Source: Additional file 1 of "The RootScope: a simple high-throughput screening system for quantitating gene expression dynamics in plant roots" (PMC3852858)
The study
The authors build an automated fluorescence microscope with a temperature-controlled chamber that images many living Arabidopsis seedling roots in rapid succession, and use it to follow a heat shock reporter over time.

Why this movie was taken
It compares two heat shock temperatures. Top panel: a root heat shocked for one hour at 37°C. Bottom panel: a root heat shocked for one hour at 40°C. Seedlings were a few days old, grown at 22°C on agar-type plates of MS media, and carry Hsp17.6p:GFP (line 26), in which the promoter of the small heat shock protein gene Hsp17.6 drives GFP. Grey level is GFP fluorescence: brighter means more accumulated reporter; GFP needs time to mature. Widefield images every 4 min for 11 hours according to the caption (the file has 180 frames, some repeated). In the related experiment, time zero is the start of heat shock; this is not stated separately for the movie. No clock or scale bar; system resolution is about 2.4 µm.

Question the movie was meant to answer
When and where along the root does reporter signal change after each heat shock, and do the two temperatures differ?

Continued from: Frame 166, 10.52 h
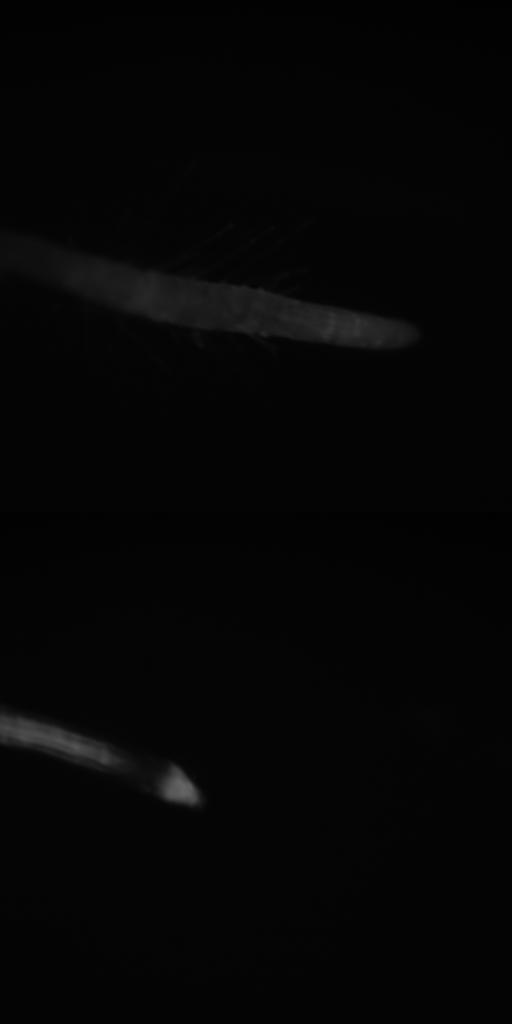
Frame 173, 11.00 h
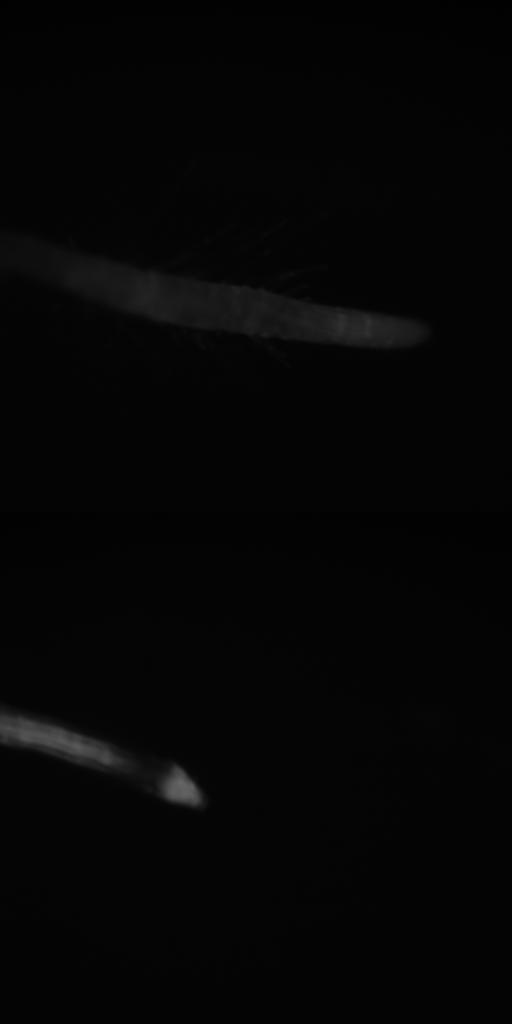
The 37°C root is still growing, with its new length now confined behind the narrow crosswise bands. Those bands travel forward with the tip and keep their spacing, while the flank bumps stay put, so cells between bumps and bands are expanding and diluting their remaining Hsp17.6p:GFP. Tissue from the bands to the tip barely lengthens, as expected of meristem. The bands may be the trailing edges of lateral root cap layers or rings of slightly brighter cells. Young hairs at the bumps lengthen further, so maturation continues.

The 40°C root is still accumulating reporter in its older tissue, by roughly a tenth over this half hour, while its cap is nearly steady and the stretch between stays much dimmer. A slight shift moves cap and spot together, so apical growth remains unproven.

Over 11 h, 37°C gave an early, growth-compatible response centred on young tissue, with a travelling bright front later. The 40°C response was patchy, delayed by about two hours in the cap and by more than four in older tissue, and is still rising, so its full size and duration are unknown. Blocked expression and cell death in the dim stretch cannot be separated without a viability stain.

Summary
Heat-unfolded proteins are known to release heat shock factors, which switch on Hsp17.6 and, here, its promoter-driven GFP. Both roots start dark. About 48 min of images precede the clock's zero, so heating probably ended near 0.2 h. The 37°C root begins accumulating reporter at about 0.4 h, first in the probable cap and early elongation zone; by 2.9–3.6 h the meristem is catching up. Whole-root signal peaks near 5 h, then fades through 11 h. That peak, nearly 5 h after the probable end of heat, is somewhat later than the published mean of 220 ± 36 min (PMC9012957). The tip advances slowly from about 1 h and faster from about 2 h, and root hairs emerge behind it from about 4 h. As cells expand, they probably dilute stable GFP, leaving brighter fronts among younger cells.

The 40°C root stays near background until its probable cap begins to brighten at about 2.2–2.9 h. A shootward spot follows at about 4.4 h and older tissue at about 5 h, with a lengthwise streak clear by 6.3 h; the streaks fill in by 10.5 h. The presumed meristem and elongating stretch remains by far the dimmest part, and apical growth is unproven. Delayed translation and injury could both contribute, because GFP shows accumulated protein, not current promoter activity.

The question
The movie answers this partly. These two roots clearly differ. At 2.20 h signal is already strong in the 37°C root's presumed elongation zone and cap, while the 40°C root is essentially dark. At 5.57 h the 37°C meristem is bright and the 40°C cap only faint, although it has been rising for about three hours. By 8.11 h the 37°C root is dimming and the 40°C cap and older streaks are rising; at 11.00 h the 40°C root is brighter and still gaining in older tissue, with a dim stretch between. One root per temperature cannot show how general this is. Heating times are inferred rather than marked, the 40°C peak and decline were not captured, and the cause of its delay remains unknown.

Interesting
First, the 40°C root's presumed meristem and elongating cells stay dim between two responding regions. Young cells may be killed, or remain unable to express the reporter. The pattern is clear, its cause is not. Viability staining, transcript in situ hybridization and later imaging of regrowth would separate these.

Second, the bright front at 37°C re-forms closer to the tip near 4.9 h and again at 8.1–9.1 h. In the second sweep it brightens while the rest dims, and growth slows to about half before rebounding. The same study's second movie shows another 37°C root with repeated fronts and growth pauses, captioned as oscillating waves of epidermal expression. I have moderate confidence in a real wave, but cannot tell pulsed expression from pulsed dilution as expansion pauses; local tilt may add. Tracking cells with a membrane marker and a second, constitutive reporter, with and without heat, would test it.

Third, the 37°C meristem dims about fourfold between 5.57 and 11.00 h, although it lengthens little. Division alone may dilute GFP too slowly, so turnover, bleaching or export of labelled cells into elongation, replaced by dimmer progeny, may add. The dimming is clear, the mechanism uncertain. Varying exposure and using photoconvertible protein to follow old reporter would distinguish these.

